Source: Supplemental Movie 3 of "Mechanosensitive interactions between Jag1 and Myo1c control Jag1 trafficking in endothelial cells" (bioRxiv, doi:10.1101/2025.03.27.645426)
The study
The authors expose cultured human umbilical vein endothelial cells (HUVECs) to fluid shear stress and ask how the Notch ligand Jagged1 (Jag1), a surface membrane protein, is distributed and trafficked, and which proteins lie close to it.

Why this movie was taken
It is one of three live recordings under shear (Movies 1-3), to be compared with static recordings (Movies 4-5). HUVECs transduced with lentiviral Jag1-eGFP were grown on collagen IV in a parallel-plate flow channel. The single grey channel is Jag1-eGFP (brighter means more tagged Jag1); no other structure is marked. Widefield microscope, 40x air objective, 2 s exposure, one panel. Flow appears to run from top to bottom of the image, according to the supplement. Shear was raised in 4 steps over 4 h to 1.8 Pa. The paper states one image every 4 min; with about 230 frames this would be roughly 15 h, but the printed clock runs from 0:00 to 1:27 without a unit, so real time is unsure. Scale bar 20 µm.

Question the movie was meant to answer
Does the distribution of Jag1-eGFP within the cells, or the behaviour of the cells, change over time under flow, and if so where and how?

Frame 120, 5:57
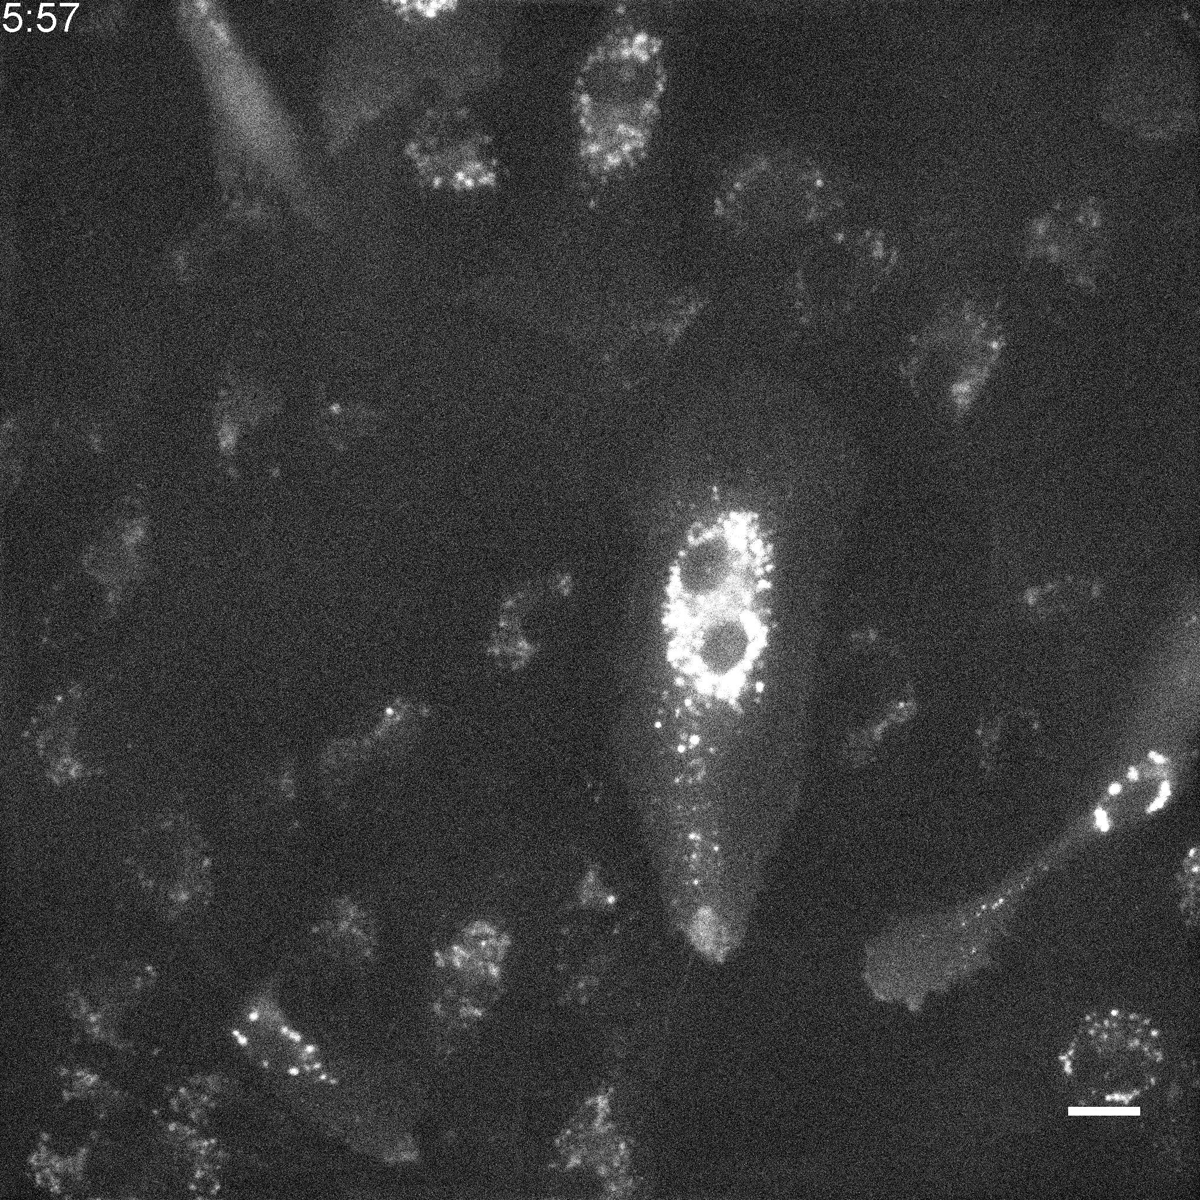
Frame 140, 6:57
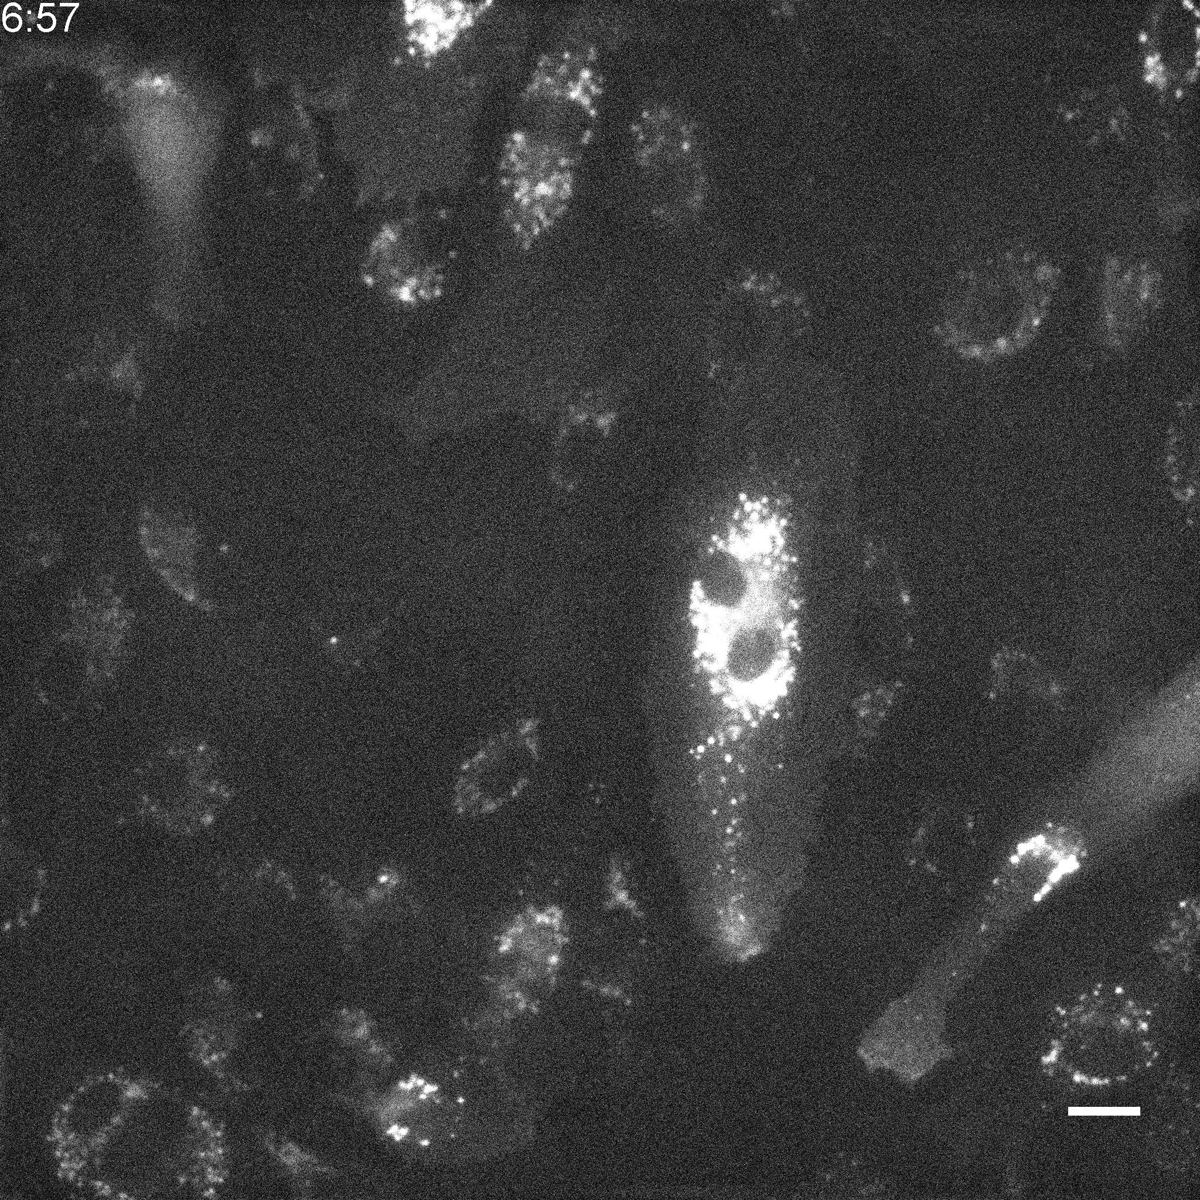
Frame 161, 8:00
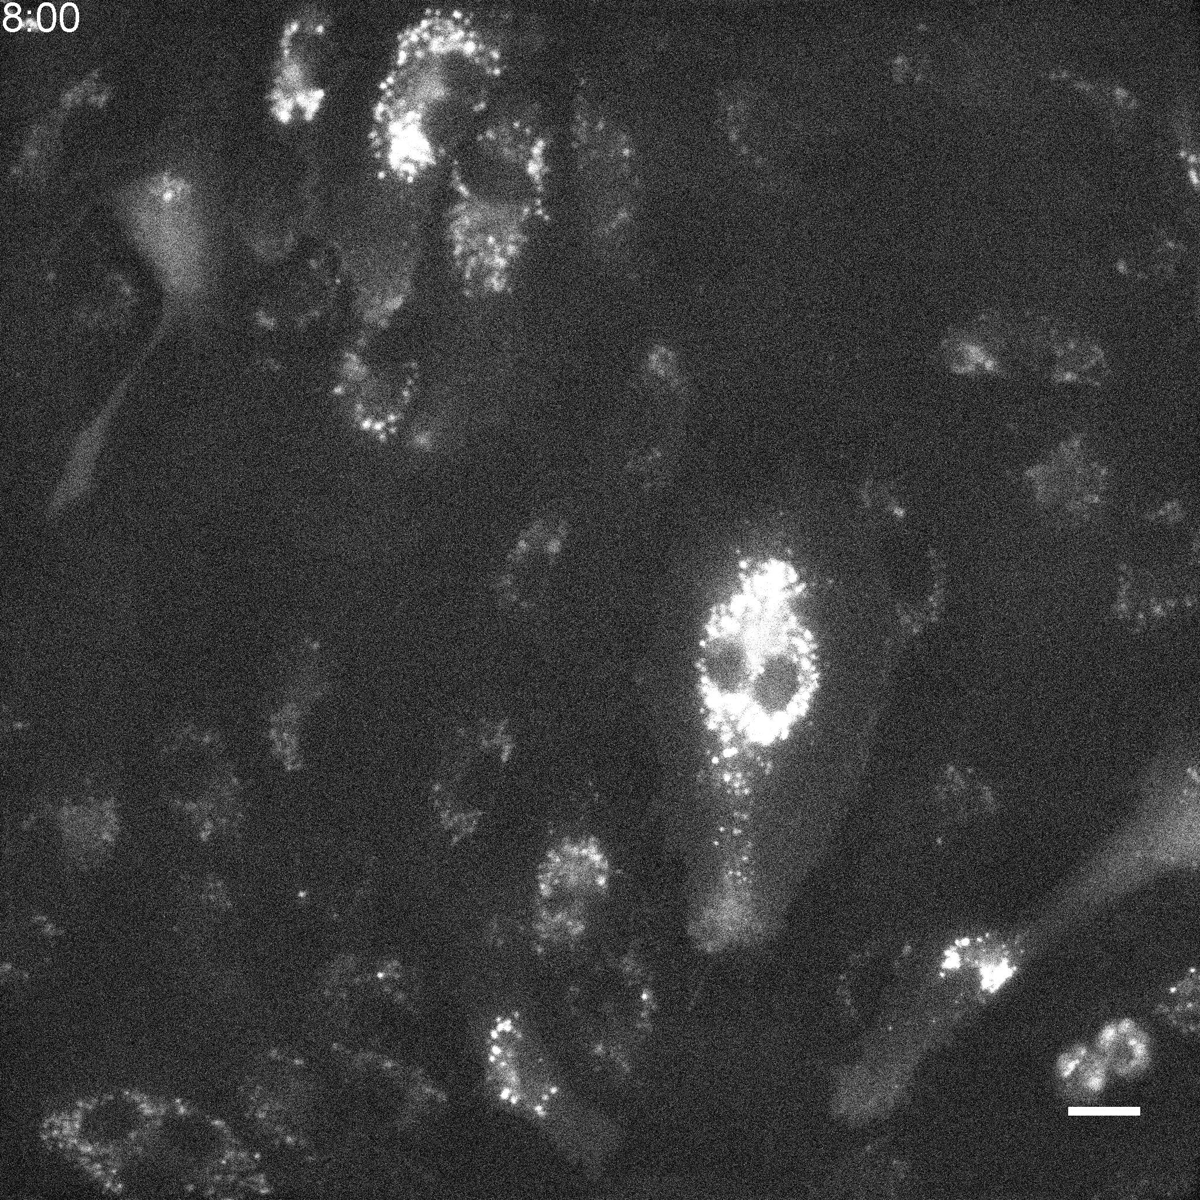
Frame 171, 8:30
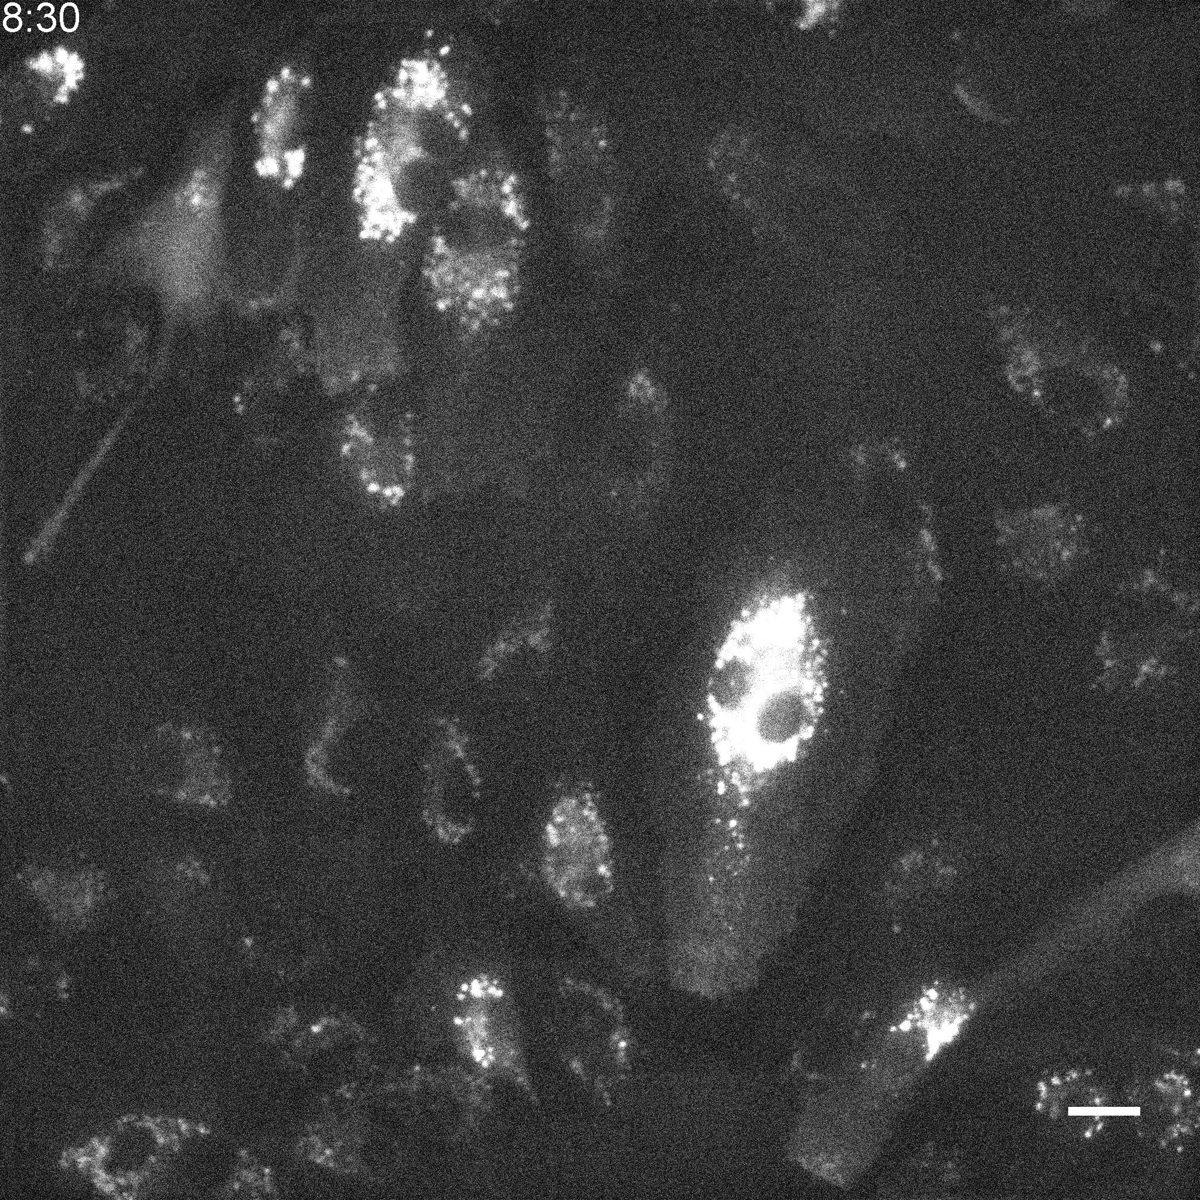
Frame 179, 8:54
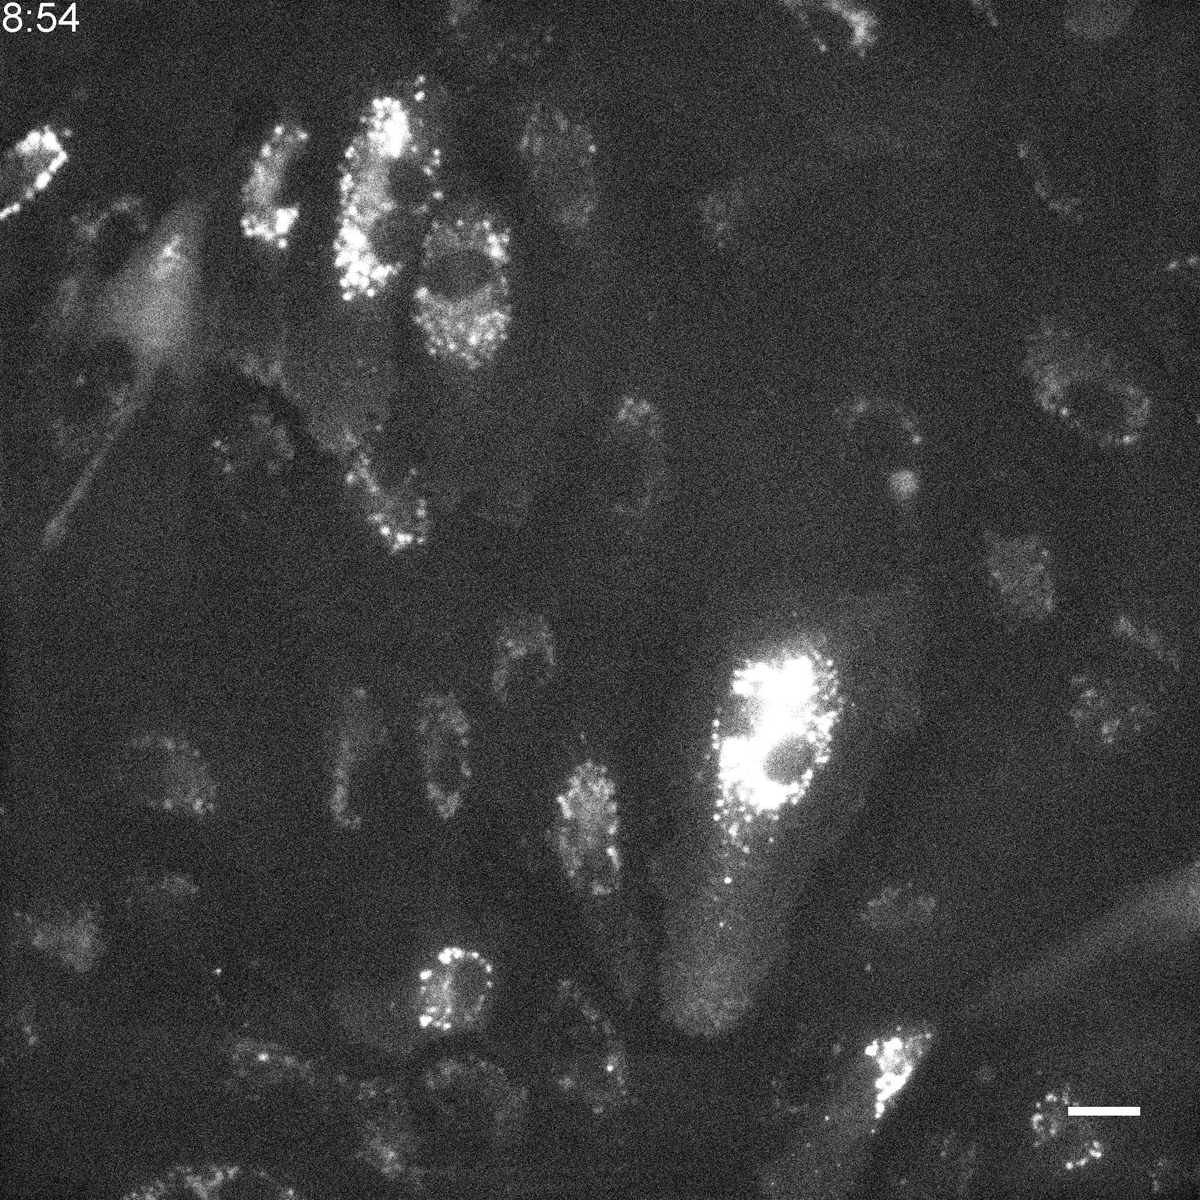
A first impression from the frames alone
A persistent single file of Jag1 puncta runs from the downstream end toward the nuclei. Seen: fine puncta lie along a narrow line rather than across the wide sheet. The line recurs through most of the stationary phase, with net inward drift reported in the notes and some outward movement. Puncta are smaller near the end and larger near the nuclei. Inference: the end may be a site of ligand uptake feeding one microtubule track, with endosomes fusing or maturing as they go in. Because Jag1 endocytosis by the sending cell is known to help activate Notch, a localised uptake site could matter for direction of signalling. The 3-4 min interval cannot link fast vesicles reliably.

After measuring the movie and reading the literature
Jagged1 spots trail inward from downstream cell end
In one blood-vessel cell measured under flow, spots of the signalling protein Jagged1 form a narrow trail from the downstream end toward the nuclei, and those that move do so mostly inward and slowly; the authors already describe such a trail as a "nucleograde chain".

The main claims about mechanism cannot be tested in this movie: total Jagged1 is tagged, there is no surface pulse, and neither endosomes, actin nor microtubules are marked. What can be tested is where the puncta lie and which way they go, and this was measured in one cell.

In this HUVEC under flow, Jagged1-eGFP forms a cap at the downstream end, and puncta occupy a narrow corridor between the cap and the two nuclei. The corridor is real. It is narrow in 59 of 59 scorable frames; 84% of 759 puncta lie in about a third of the sheet width, with a spread of 3.1 µm in a sheet 36 µm wide. Diffuse sheet brightness is far broader, so a thick cell middle does not explain it. The band lines up with the cap better than with the midline. "Single file" overstates it: 239 of 359 occupied segments hold two or more puncta.

The drift is inward on balance, with exceptions. Of 38 linked tracks, 17 go inward, 5 outward and 16 hardly move; shuffled frame order gives only 3-8 tracks. Frame-to-frame displacement is inward in all three time windows, about 0.35-0.56 µm/min at 4 min per frame. Against this, none of 8 linked tracks goes inward in frames 135-149, and after frame 135 longer lags give no consistent direction. In frames 150-168 the cell body moves the opposite way, so it does not pull the puncta along. The proposed size gradient is weak and the spots nearest the cap are not the smallest; fusion on the way in is unsupported.

Uptake at the pole and inward transport is a fair reading, but inferred. A single microtubule track is not shown. Visible motion is much slower than motor runs, so cargo is mostly paused or on a slow carrier; one steeper streak near the cap warns against a single speed. The cap is dimmer when the downstream edge advances (rho -0.55), in serially correlated frames of one cell.

By eye, similar puncta appear in both other shear movies and in neither static one, where cells have few puncta at all. Drift could not be measured in those shear movies.

The source paper already reports this. It describes downstream accumulation "followed by nucleograde transport", draws puncta with inward arrows in Fig. 1E, and names the "nucleograde chain" in Supplemental Fig. 1. VE-PTP and Notch1 also polarise downstream and are internalised. A decisive test would be fast imaging with actin and microtubule markers, a surface Jag1 antibody pulse, and blebbistatin against nocodazole.

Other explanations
1. Slow conveyor (cortical actomyosin flow, or membrane swept in as the end stalls). For: slow smooth tracks; opposite to cell body motion in frames 150-168; the cap is dimmer when the tip advances (rho -0.55, one cell, frames 100-185, serially correlated); authors note static reorganisation only when a protrusion retracts. Against: 16 of 38 tracks nearly still and 5 outward; a steeper streak near the cap; published protrusion actin flow is faster, 1-5 µm/min (PMC2518865); no actin marker. Probability 0.25 as main mover; it overlaps with the best explanation, which names no motor.
2. Remnant of the narrow tail of frames ~66-92. For: puncta lined that tail. Against: by eye, streaks start at the cap around frames 110 and 124; the band follows the cap. 0.15.
3. Net outward delivery of Jag1. For: 5 outward tracks; fast steps are missed at this interval. Against: 17 inward. 0.1.
4. Thickness or optical effect. Against: diffuse brightness is much broader than the band. 0.03. Fixed row stripes (near y 775 and 930) are horizontal and cannot make slanted tracks.
5. Aliasing of fast vesicles. Against: tracks up to 24 frames and few tracks in shuffled order; not excluded for faint or fast puncta.

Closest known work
Nearest: source preprint 10.1101/2025.03.27.645426 (opened): same chain, direction and movies. Left over: width, speed, in/out counts, cap-edge relation, all from one cell.
PMC10086590 (opened, passages): VE-PTP polarises downstream in HUVEC and enters EEA1/Rab5 endosomes near the tip; same kind of event, other cargo, fixed cells.
PMC10774230 (opened, passages): extends that in vessels.
PMC13440619 (opened, passages): shear relocalises Jag1 downstream of flow; no inward file in the passages read.
PMC12877406 (opened, passages): Notch1 polarises downstream and is cis-endocytosed; Jag1-mEmerald did not noticeably polarise in those cells, which conflicts with the source paper.
PMC6712036 (opened, passages): shear raises Jag1-mediated uptake of Notch ectodomain beads; no polar site.
PMC2518865 (opened, passages): virus carried by actin retrograde flow at 2.2 µm/min; similar kymographs, faster.

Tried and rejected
Strict single file (239 of 359 occupied segments hold two or more puncta). Size gradient or maturation (rho -0.15; widest spots nearest the cap; 10 of 17 inward tracks brighten). Thick-midline artefact. Drag by cell body movement in frames 150-168. Consistent drift at lags 2-3 after frame 135 (failed). Linked-track drift in frames 135-149 (0 inward of 8). Drift in Movies 1 and 2 (unreliable). Searches for a slow Jag1 or endosome conveyor in endothelium gave no match.

